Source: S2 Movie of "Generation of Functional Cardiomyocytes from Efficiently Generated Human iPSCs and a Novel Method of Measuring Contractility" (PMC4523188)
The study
The authors reprogram adult human skin fibroblasts and umbilical vein endothelial cells into induced pluripotent stem cells (iPSCs) with plasmid DNA plus mRNAs, differentiate these into cardiomyocytes (iCMCs), and measure motion in the cultures by frame-by-frame image cross-correlation (particle image velocimetry).

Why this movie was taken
It shows an iCMC culture on day 8, the first of three consecutive days on which the same area was recorded. The text indicates the cells come from fibroblast-derived iPSCs. Single panel, label-free transmitted light in grey levels (phase contrast or bright field, 5x or 10x objective; which one is not stated for this movie). No fluorescent marker. The paper says the area initially held three aggregates, analysed as areas 1 to 3; they are not marked in the frames. Methods give 10 frames per second and recordings of about 30 s; the file has 624 frames. No clock or scale bar is visible.

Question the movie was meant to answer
Is there movement in the culture at this age, and if so, where is it and how is it timed in different parts of the field?

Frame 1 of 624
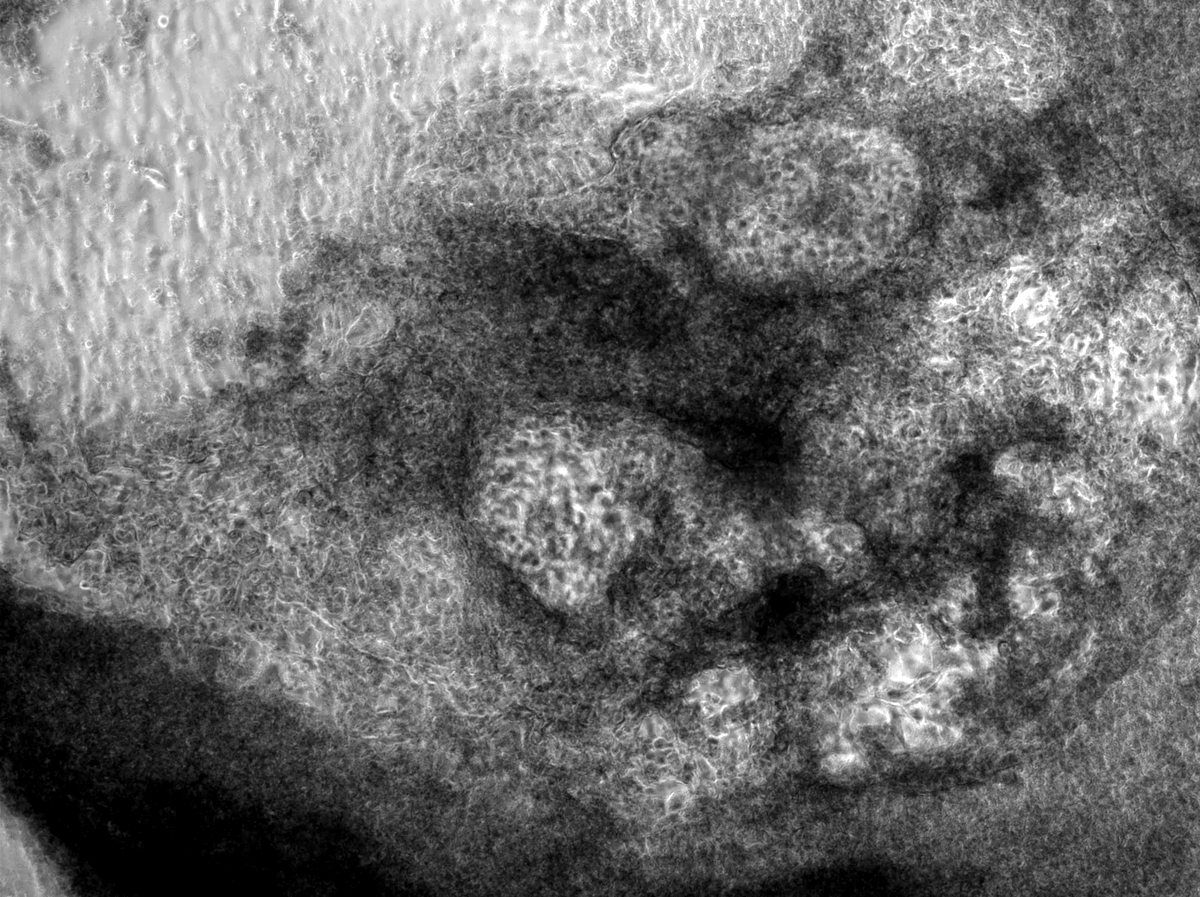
This culture is human iPSC progeny on day 8 of cardiac differentiation, when, in comparable protocols, the first cardiomyocytes typically begin beating without a pacemaker nerve. Known physiology explains how: immature cardiomyocytes depolarise spontaneously, calcium enters through L-type channels and triggers further release from internal stores, and troponin lets the sarcomeres shorten. Gap junctions pass the depolarisation between neighbours, so a connected group contracts nearly together, whereas groups separated by poorly coupled cells can keep their own rhythms. Non-contracting cells and matrix are also pulled along, so motion marks where force reaches, not only where it is made.

The cells have grown into a very uneven tissue. A thin, light-transmitting sheet at one corner meets dense, probably multilayered tissue that blocks much of the light, and within this sit rounded, coarsely textured clumps and looser islands where separate cell outlines show. Some of these may be the three aggregates the authors analysed, but contrast here reports thickness and refraction, not cell identity, so I cannot say which cells are cardiomyocytes. Nor can one still frame show whether any are contracting. The following seconds test that: rhythmic shortening and recoil would reveal working muscle, and its timing across regions would suggest whether they are coupled.

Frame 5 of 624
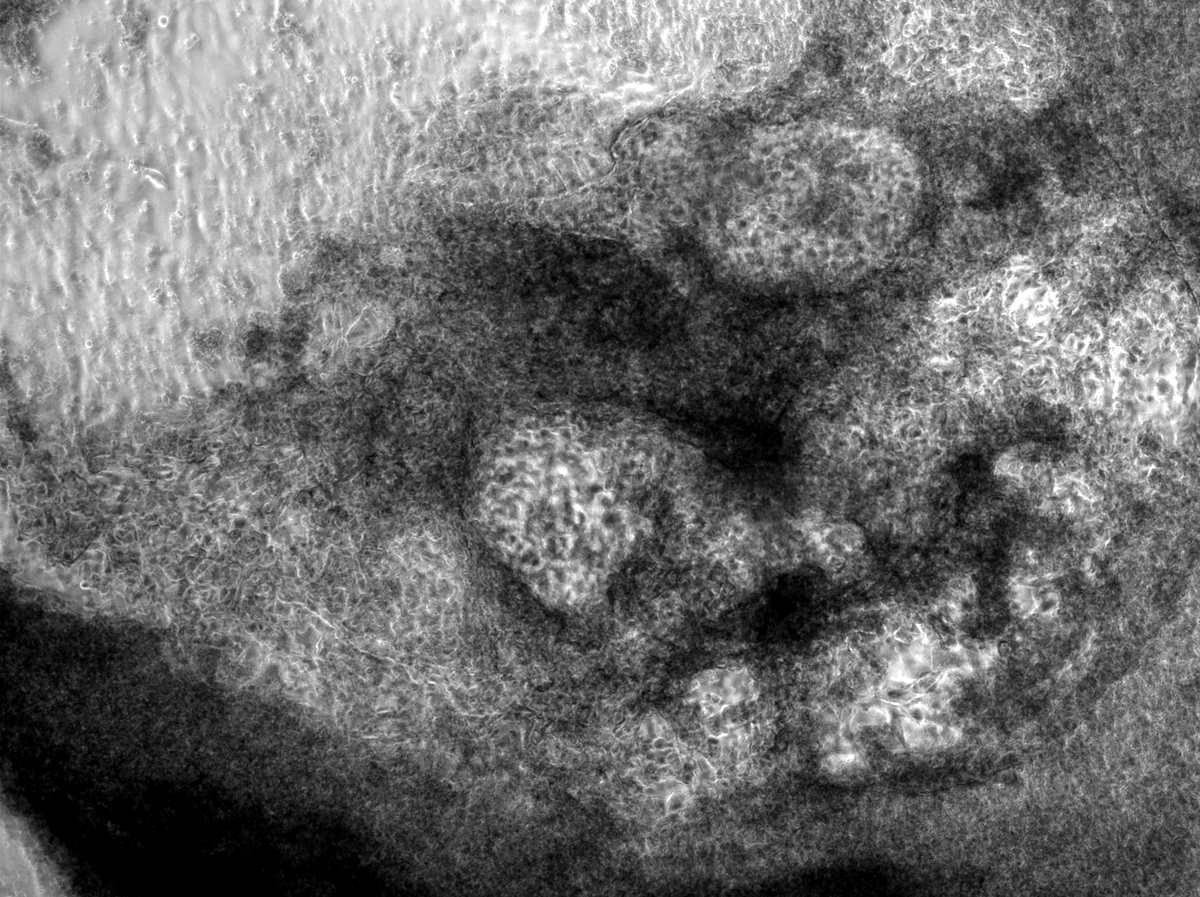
The tissue stays mechanically quiet over this interval. The rounded clumps, the looser islands and the thin sheet beside them all keep their outlines and spacing, with no shortening or recoil larger than the flicker between neighbouring frames. Because each recorded image appears about twice in the file, only about 0.2 s has passed.

That is too short to say the culture is not beating. Early human iPSC-derived cardiomyocytes elsewhere often beat roughly once every one to two seconds, and each contraction and relaxation takes a few tenths of a second. Any cardiomyocytes here could therefore be in diastole, with calcium pumped back into stores or out of the cell and the membrane drifting toward its next threshold. Equally, this tissue may contain no working muscle yet, or shortening too weak to move the dense surrounding cells. Stillness alone cannot separate these.

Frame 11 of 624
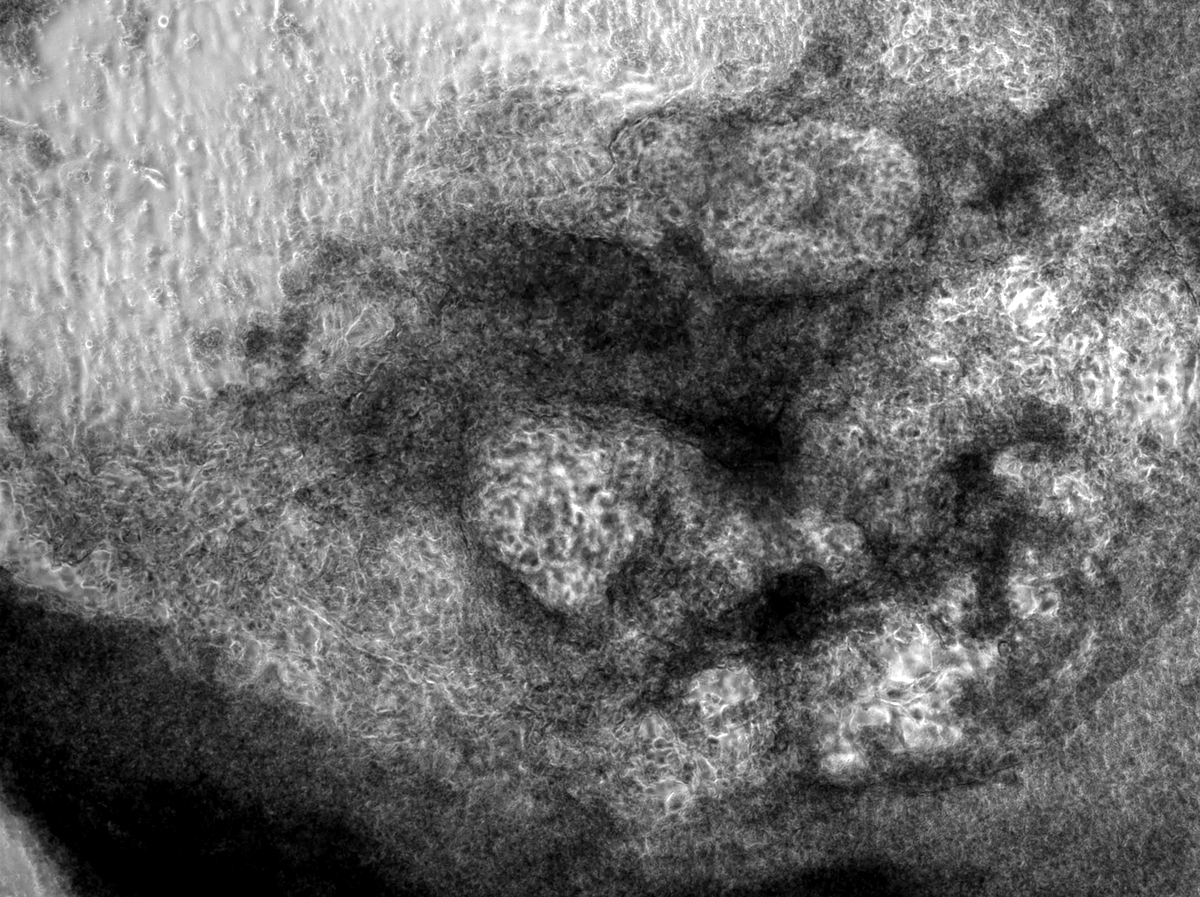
Part of the tissue now shortens, the first sign here of working muscle. Within about 0.2 s the dense tissue beside the thin sheet shifts and changes texture, followed by the dark tissue next to it, the oval clump and the bright islands nearest that clump. The far sheet and the islands farther from the oval clump hold still. A stage or focus shift would move everything, so the force is local. Much of the texture change probably comes from thick tissue tilting or moving through the focal plane as it is pulled.

The tissue beside the sheet moves first, while the oval clump still looks unchanged; one recorded image later, about 0.1 s, the clump and the islands next to it have moved too. That order would fit an action potential spreading through gap junctions away from the sheet side, but separate pacemakers or slow mechanical drag could also produce it. The central clump and the near islands move roughly half as far as the sheet-side tissue, and toward it, so they may be tugged rather than contracting. Recoil remains untested.

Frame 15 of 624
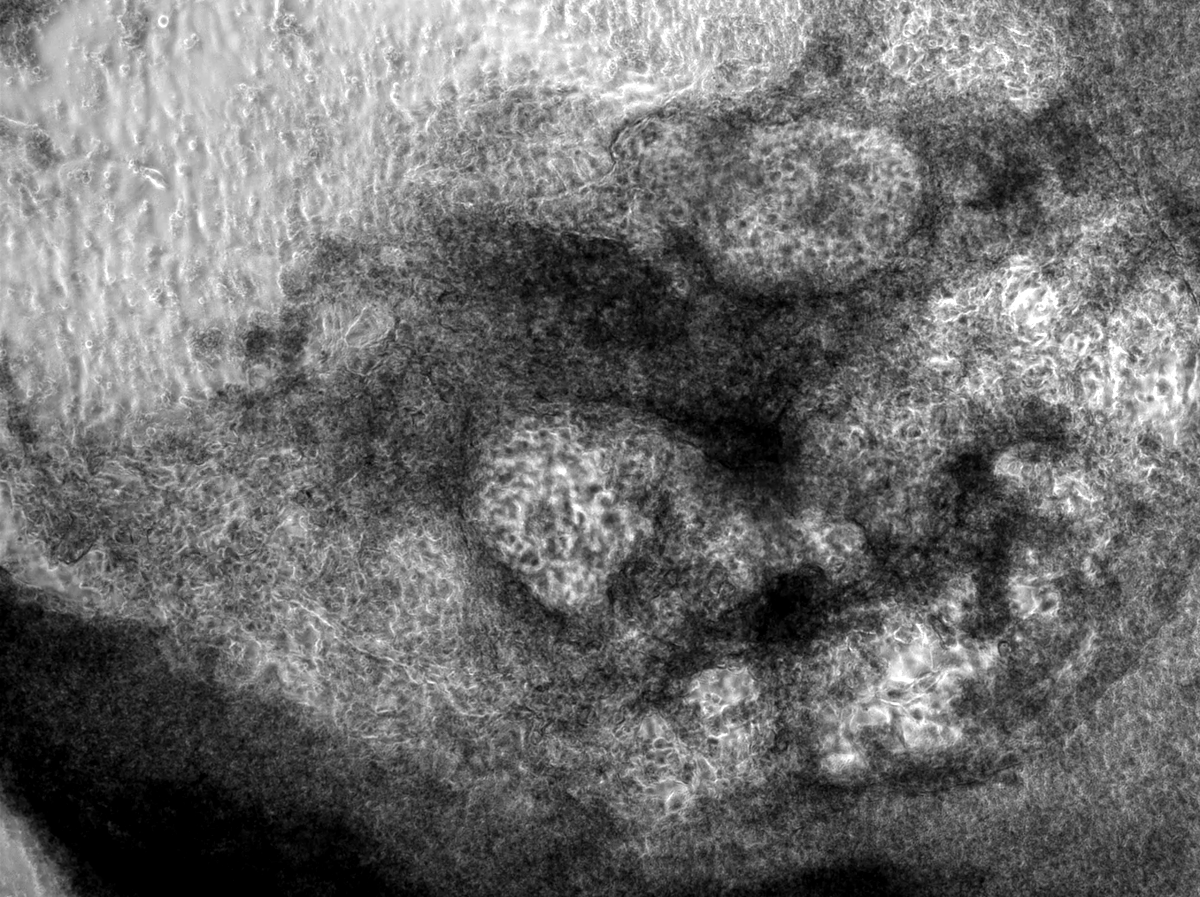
The muscle begins to relax, but not everywhere at once. Over these 0.2 s the dark tissue and the oval clump, which were furthest displaced when the interval opened, recover most of the way to their resting pattern, so the oval clump's spotted texture sharpens. The bright islands beside the oval clump follow it back. The dense tissue next to the thin sheet, although it moved first, is still near its greatest displacement and has barely begun to recover. The cell clusters at the sheet's margin are now pulled by a small amount, and the far sheet stays still. Adhesion to the dish probably holds the margin, so force from the deeper tissue fades before reaching the sheet.

Relaxation requires SERCA and sodium-calcium exchange to lower cytosolic calcium, releasing troponin and letting stretched tissue recoil. The sheet-side cells may hold calcium or tension longer, or they may simply be pulled for longer by neighbours; motion alone cannot separate these. A repeat would establish beating.

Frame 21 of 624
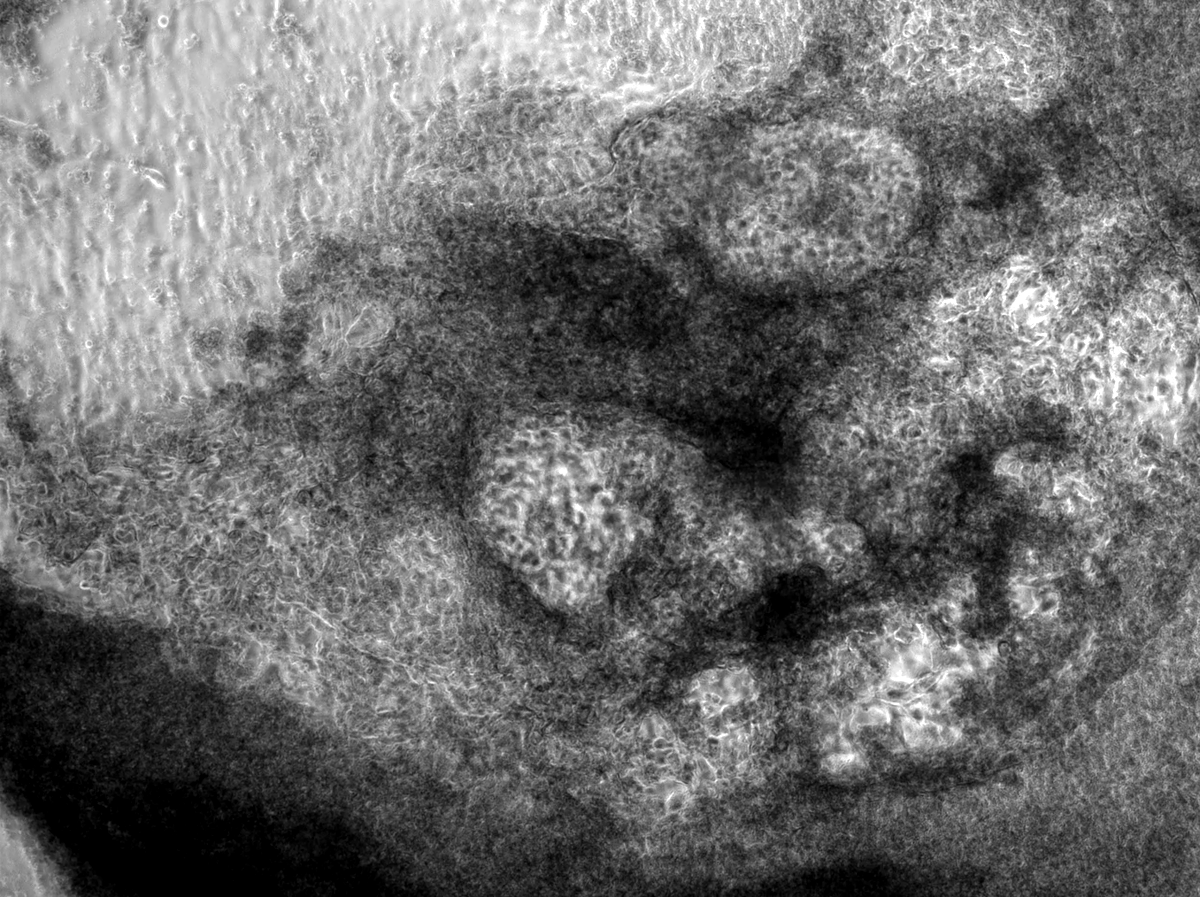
The tissue beside the thin sheet now relaxes, so the first contraction ends. Most of the change comes early in this 0.3 s, when the dense tissue slides back and its strand-like texture returns; only small adjustments follow, and the last recorded images are nearly alike. The oval clump, the dark tissue next to it and the central clump complete the small remainder of their recovery, while the far sheet holds still.

Because the tissue has regained almost exactly the layout it had before the twitch, this is recoil and not a held contraction. Fast return with a slowing tail fits relaxation: as SERCA and sodium-calcium exchange clear calcium, cross-bridges detach, and stretched matrix and neighbouring cells recoil, quickly at first and then more slowly against viscous resistance. The whole event took about half a second, which fits one twitch and is far too fast for cell crawling. The tissue between the central clump and the farther bright islands never made a large movement of its own, so this twitch did not visibly recruit it. One event is not a rhythm; a second twitch in the same places would support repeated pacing.

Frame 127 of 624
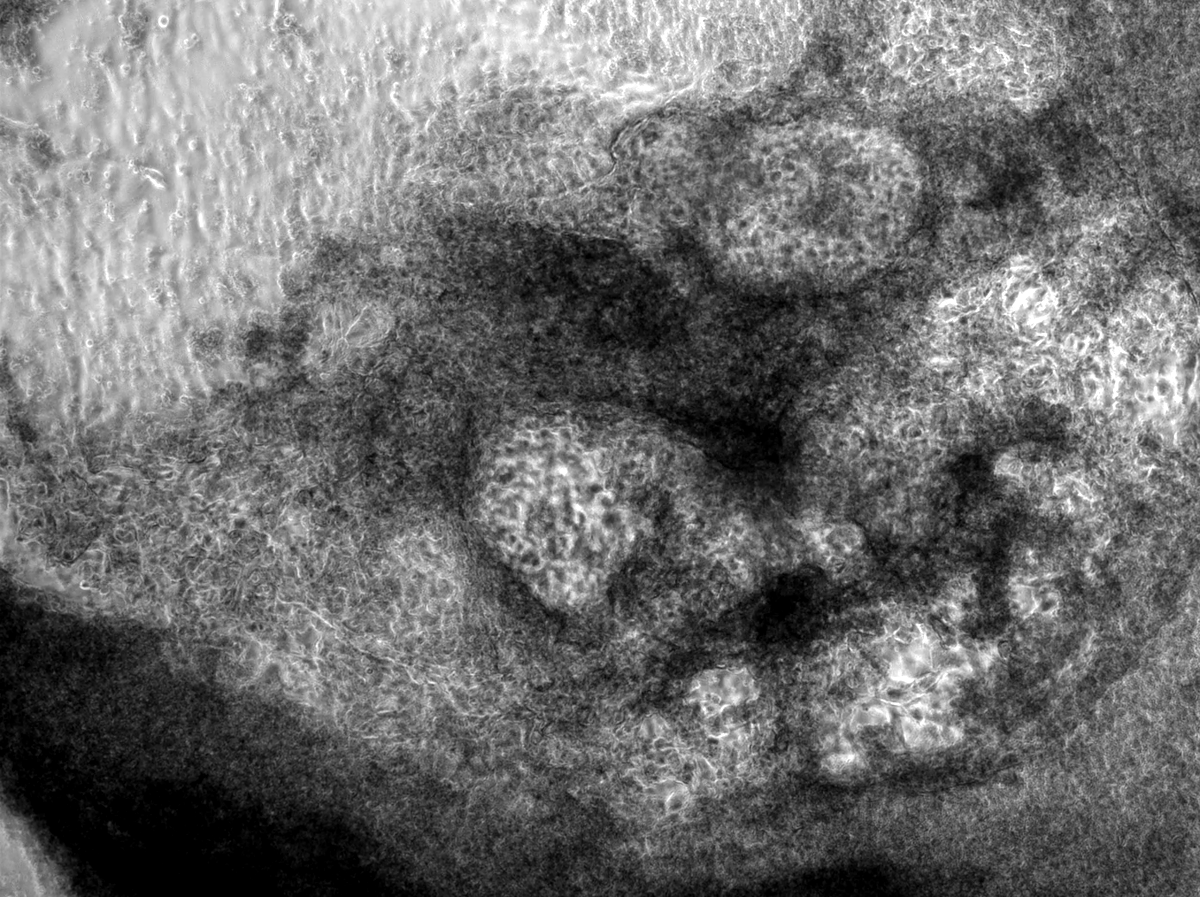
The culture now behaves like beating muscle with at least two contracting territories. The tissue beside the sheet, with the dark tissue and oval clump, twitches briefly and recovers, as it has about once a second. About 0.2 s later, tissue below and beside the central clump contracts, and the movement spreads over roughly another 0.2 s through the small round structure to the bright islands. The round structure is displaced within about 0.2 s of onset and is almost back by about 0.5 s. The central clump lies between the territories and is moved by both.

The second territory did not follow the first twitch of the recording, nor most of those since: of the five sheet-side beats before this one it followed only one, with the same lag of about 0.2 s. A constant lag with missed beats favours a weakly coupled bridge that conducts late or not at all; a separate pacemaker remains possible.

The tissue returns almost exactly to its pattern at the start of the recording, with no visible lasting remodelling. Calcium removal and elastic recoil probably reset it between beats.

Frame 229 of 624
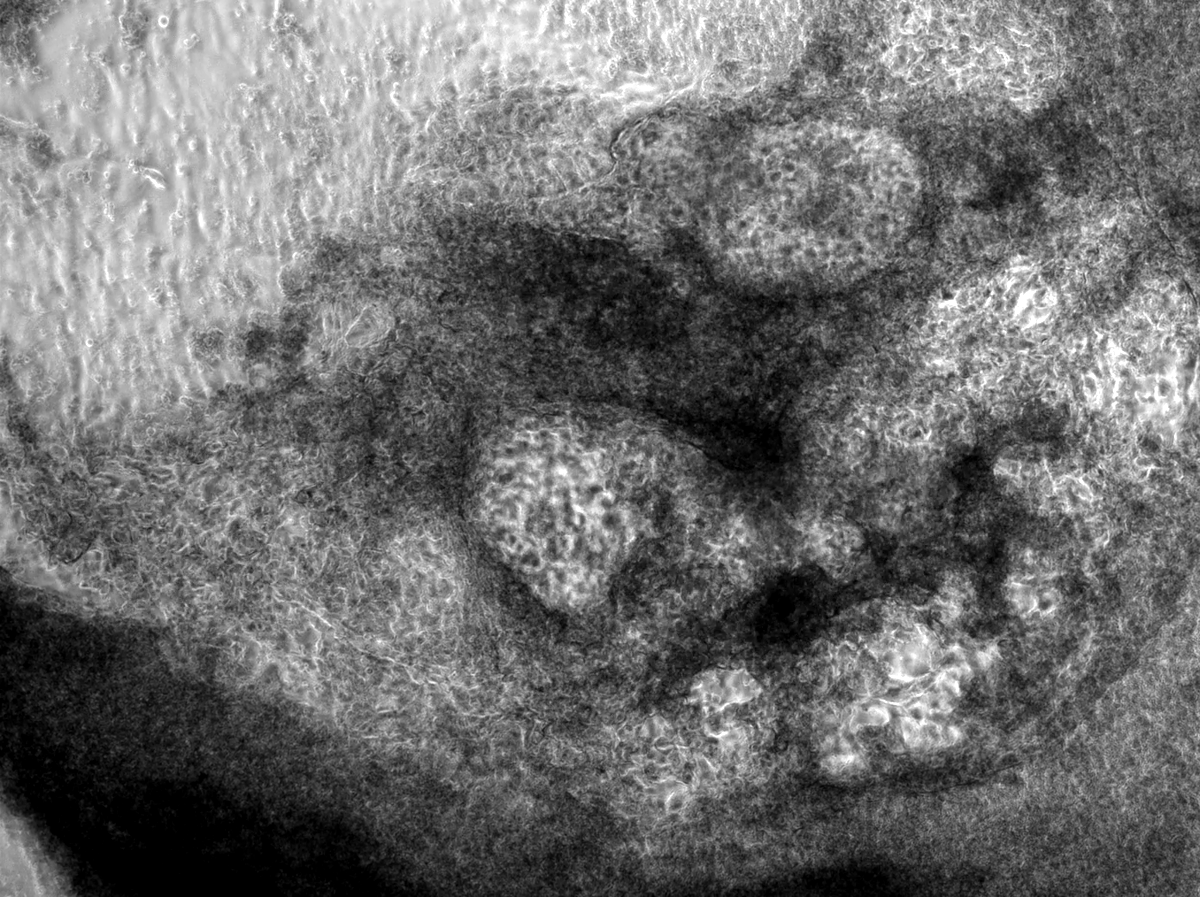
The two territories now fire in alternation: sheet side, bright-island side, then sheet side again within half a second. The sheet-side tissue and oval clump twitch while the tissue between the central clump and the bright islands rests. About 0.3 s later that second tissue contracts: the small round structure shifts and loses its clear outline within 0.1 to 0.2 s, pulling the nearby dark tissue and islands along. About 0.2 s after that, the sheet side contracts again, only 0.5 s after its previous beat instead of the usual second.

An impulse that crossed late to the second territory could have returned and re-excited the first, an echo beat. A chance early pacemaker discharge would look the same once. In the preceding seconds the second territory beat every 0.9 s, steadier than the sheet side, and its lag shrank until it led slightly, so it probably has pacemaking ability of its own.

Fast shortening with slow recovery fits rapid calcium entry and slower removal; iPSC-derived cardiomyocytes elsewhere make poor use of their internal calcium stores (PMC9504605), and viscous drag probably adds to it. Recovery here is still incomplete 0.4 s after the peak.

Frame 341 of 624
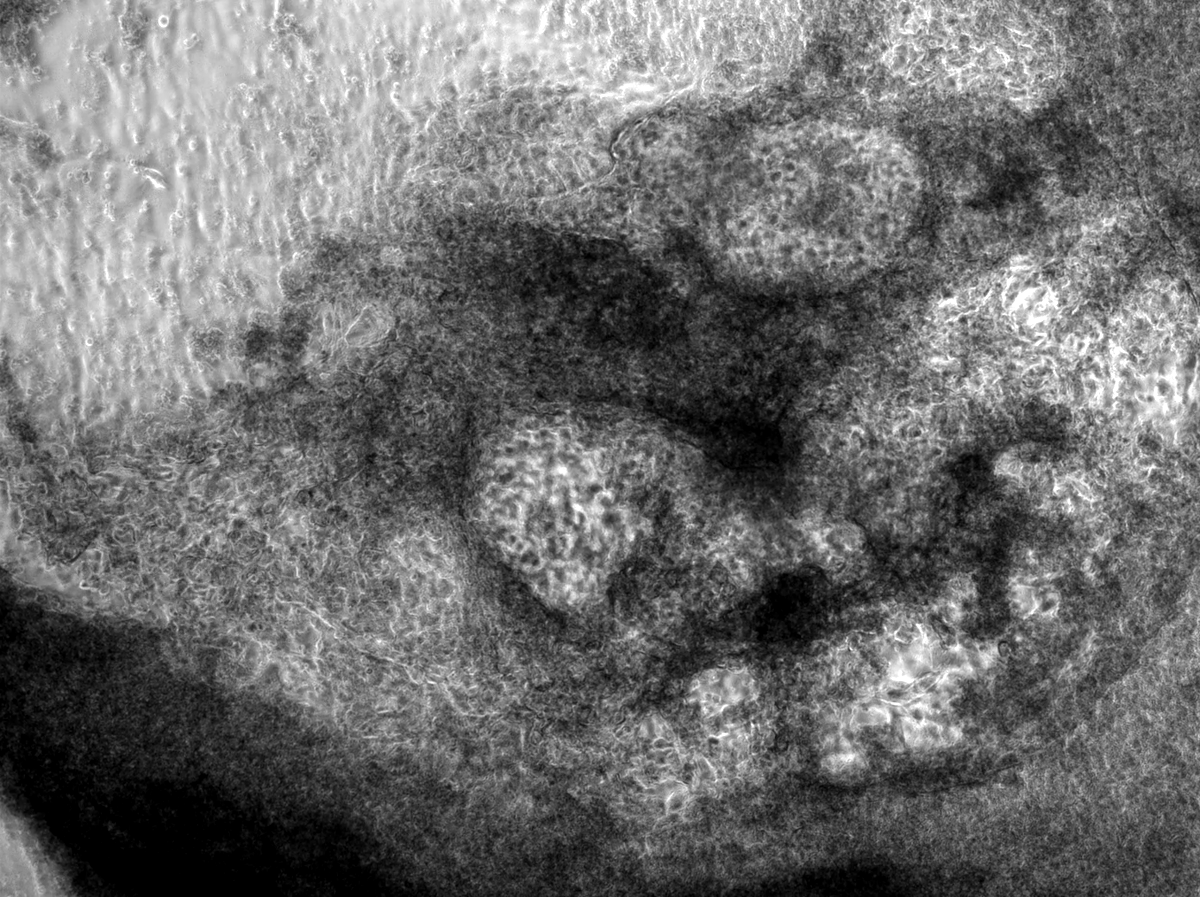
The sheet-side muscle beats alone. The tissue between the thin sheet and the central clump rests for about 0.5 s, then its strands and dark patches rearrange within about 0.1 s and return close to their resting pattern over the next 0.3 to 0.4 s. The oval clump and the islands next to it move with this beat and recover sooner, in about 0.2 s. The fast onset suggests near-synchronous excitation, probably through gap junctions, though passive pulling of neighbours would also look quick. The thin sheet does not move and its marginal cell clusters move little, so force still fades there.

The tissue between the central clump and the farther bright islands is only tugged slightly, and the small round structure keeps a clear outline. This is the third sheet-side beat in a row that it has not answered; it has been silent for about three and a half seconds. The impulse is therefore probably blocked on the way, and any pacemaker in that territory is also silent. Fatigue of the cells looks less likely than block or suppressed excitability, but motion cannot decide this.

The resting layout matches that of nearly six seconds ago, so repeated beats leave no visible lasting deformation.

